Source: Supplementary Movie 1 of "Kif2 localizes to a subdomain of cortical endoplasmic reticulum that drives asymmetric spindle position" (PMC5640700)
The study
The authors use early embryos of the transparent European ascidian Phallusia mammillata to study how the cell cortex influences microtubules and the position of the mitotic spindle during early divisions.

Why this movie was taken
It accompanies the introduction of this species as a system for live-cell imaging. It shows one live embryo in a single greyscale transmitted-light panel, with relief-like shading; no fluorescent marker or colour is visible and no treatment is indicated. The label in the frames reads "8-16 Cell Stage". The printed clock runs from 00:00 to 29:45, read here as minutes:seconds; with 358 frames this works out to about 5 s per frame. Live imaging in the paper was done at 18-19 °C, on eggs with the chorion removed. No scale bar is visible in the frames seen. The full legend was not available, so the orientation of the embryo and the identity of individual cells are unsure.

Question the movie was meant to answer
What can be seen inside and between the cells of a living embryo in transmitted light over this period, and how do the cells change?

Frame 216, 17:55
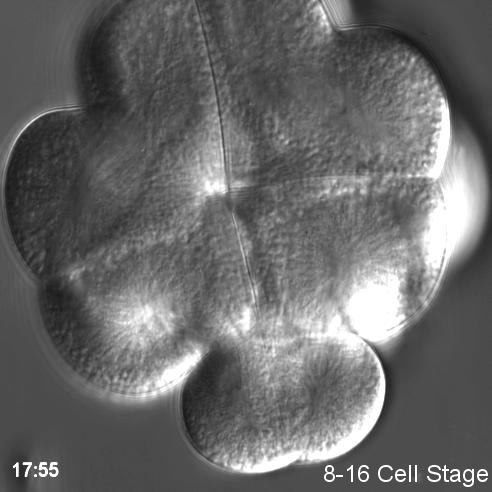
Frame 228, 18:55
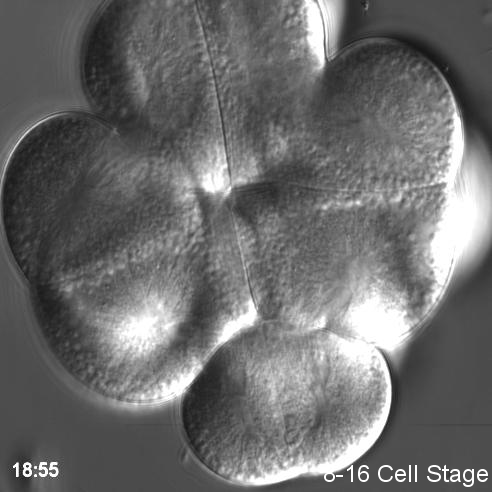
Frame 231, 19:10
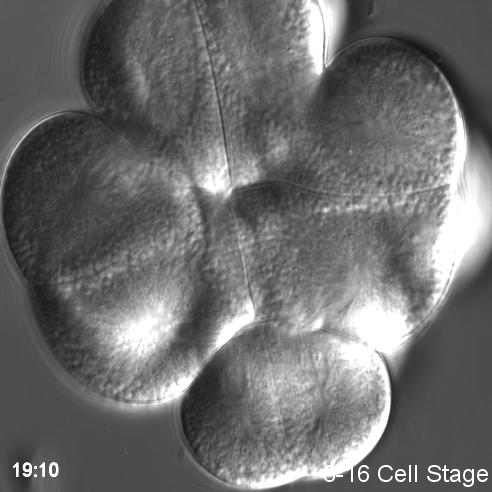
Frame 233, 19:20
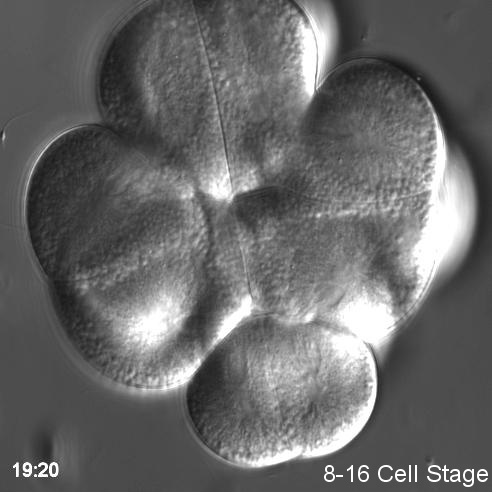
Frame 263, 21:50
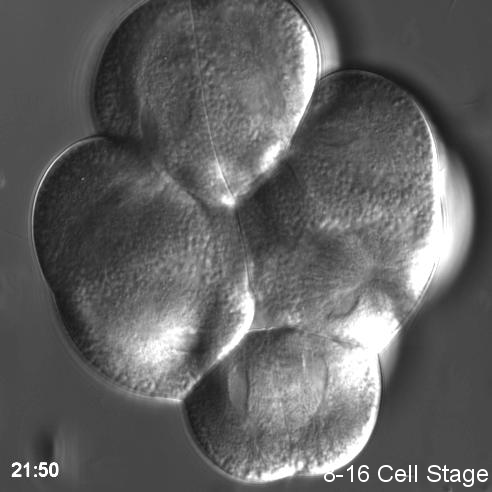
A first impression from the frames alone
Newly formed nuclei in the small daughters lie along the old spindle axis, not across it. Seen: fibres cross the furrow roughly parallel to the midline, yet the lens-shaped nuclei in both small daughters are elongated in nearly that same direction, like a facing pair beside the midline. The large daughter's lens is oblique to the axis. Established: telophase chromatin normally reforms as a plate perpendicular to the spindle axis. Inference: nuclei, or the whole chromatin-centrosome unit, may rotate by a large angle soon after anaphase, perhaps because the centrosome is held by the posterior cortex or the furrow turns the small cell. A strongly tilted spindle could give the same view.

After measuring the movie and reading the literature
New nuclei lie nearer the old spindle line
After an unequal division in a sea-squirt embryo, the new nuclei of the two small cells become long lenses beside the midline, closer to the direction of the old spindle than across it; a second movie fits growth and stretching between the centrosome and a leftover cap of microtubules, but the cause was not tested and some nuclei in other cells do the same.

What could not be tested comes first: there is no chromatin label, no usable 3D series and no telophase perturbation, so the cause of the nuclear shape is inferred.

In the transmitted-light movie both small posterior cells (B5.2, 2 of 2) re-form a lens-shaped nucleus beside the midline. Edge orientation is -5 +/- 3 and -3 +/- 8 degrees from vertical, above most nucleus-free boxes from frame 254. Only the right cell's old spindle could be measured: fibres at -11 to -15 degrees. The lens is 10-28 degrees from it. The large right daughter's lens is at -46 to -49 degrees, about 31-38 from that spindle, so it is oblique, as the first reader said.

In Supplementary Movie 2 both B5.2 nuclei end within 4 degrees of vertical, while their spindles had leaned 30-42 degrees; the left difference, 38-45 degrees, is borderline. Movie 3 shows the shape clearly in one B5.2 cell of two, but no earlier spindle. Movies 5 and 7 cannot test it. Over all nuclei with a measured spindle, 6 of 7 end at or within 45 degrees of it, including 2 of 2 anterior daughters. The seventh, a B5.1 nucleus, is 49-56 degrees away. The behaviour is thus not confined to the small cells, nor shown to be universal.

How do they get there? In Movie 2 each small nucleus lies between the posterior aster and a bright anterior microtubule cap, probably the spindle remnant. Area rises from 225 to 737 and from 291 to 659 pixels, and the final axis is 9-12 degrees from the aster-to-cap line in 2 of 2. That line turns towards the midline, by about 11 and 26 degrees, so part of the first reader's turning is seen. A start across the axis is supported in only 1 of 2 nuclei: the right one measures about +50 degrees when its V outline is whole but -48 to -73 when one lobe is caught. I favour growth and stretching (0.6) over large rotation (0.2). A steep tilt is unlikely, since both poles appear in one view.

The source passages, Figs 1, 2, 3, 5, 6, the supplement text and legends do not describe it. Supplementary Fig. 1 shows plates across the spindle at late anaphase one division later. Opened papers on Phallusia spindles do not cover nuclear shape in the passages read. This is a modest finding.

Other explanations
1. Rotation of the nucleus or chromatin-centrosome unit (about 0.2). For: the aster-to-cap line turns by about 11 deg (L) and 26 deg (R), and the pole line by 6-7 deg over frames 62-70, so a moderate turn of the unit is seen; the right nucleus could have turned about 50 deg. Against a large rigid turn: shape and area change strongly, and a transverse start is seen in only 1 of 2 nuclei.
2. Steeply tilted spindle with plates still perpendicular (about 0.05). Against: both poles are visible in one confocal view in Movie 2 (projection not excluded) and both asters are visible together in Movie 1. A circular disc across the axis cannot look elongated along the projected axis (geometry).
3. Shaping along the next division axis by separating centrosomes (about 0.1). Against: in Movie 3 frames 1-12 paired foci lie close together at the posterior end.
4. DIC or focus artefact (under 0.05). Against: fluorescence movies show the same shape as a dark microtubule-free nucleus.
5. Special to the small CAB cells (low). Against: 2 of 2 anterior A4.1 daughters (-16 to -23 and +20 to +23 deg, frames 88-92; spindles about -45 and +48) and 1 of 2 B5.1 nuclei are also nearer the old axis. The other B5.1 nucleus (-89 deg, aspect 1.24; spindle +35 to +42) is 49-56 deg away and counts against generality.

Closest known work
Nearest opened: PMC8691831 (passages), Phallusia unequal divisions with Ensconsin and H2B. Same species and labels; the passages treat spindle position at the 4-8-cell division, not nuclear shape after anaphase. Also opened: PMC5319837 (passages), Phallusia spindles against cell shape; nuclei only as markers. Not opened, abstracts or highlights only: PMC6286407 and PMC12607486 (envelope re-forming on chromatin discs, resealing coupled to spindle microtubule removal, no lens orientation), PMC6959978 (reorientation of division during telophase in mouse epidermis), PMC4978527 (posterior centrosome held by a membrane invagination in later ascidian epidermis). Left as new, as far as these searches reach: the final lens angle relative to the old spindle in B5.2, and its alignment with the aster-to-cap line.

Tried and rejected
Whole-frame dark-blob segmentation caught mostly gaps between microtubules. Seeded segmentation leaked in some frames (a check frame 96 R; a check Movie 3 frames 98 L, 104 R, 108; a check frame 96 R) and alternated between one lobe and the whole V for the right nucleus at frames 78-94. Wide tensor boxes in Movie 1 included the cell edge and gave a wrong left angle of up to -41 deg. Some automatic cap or aster picks are doubtful (L frames 78 and 80). Movie 3's next division: nuclei about +46 to +52 and -52 deg against a roughly left-right spindle judged by eye; used as neither support nor refutation.

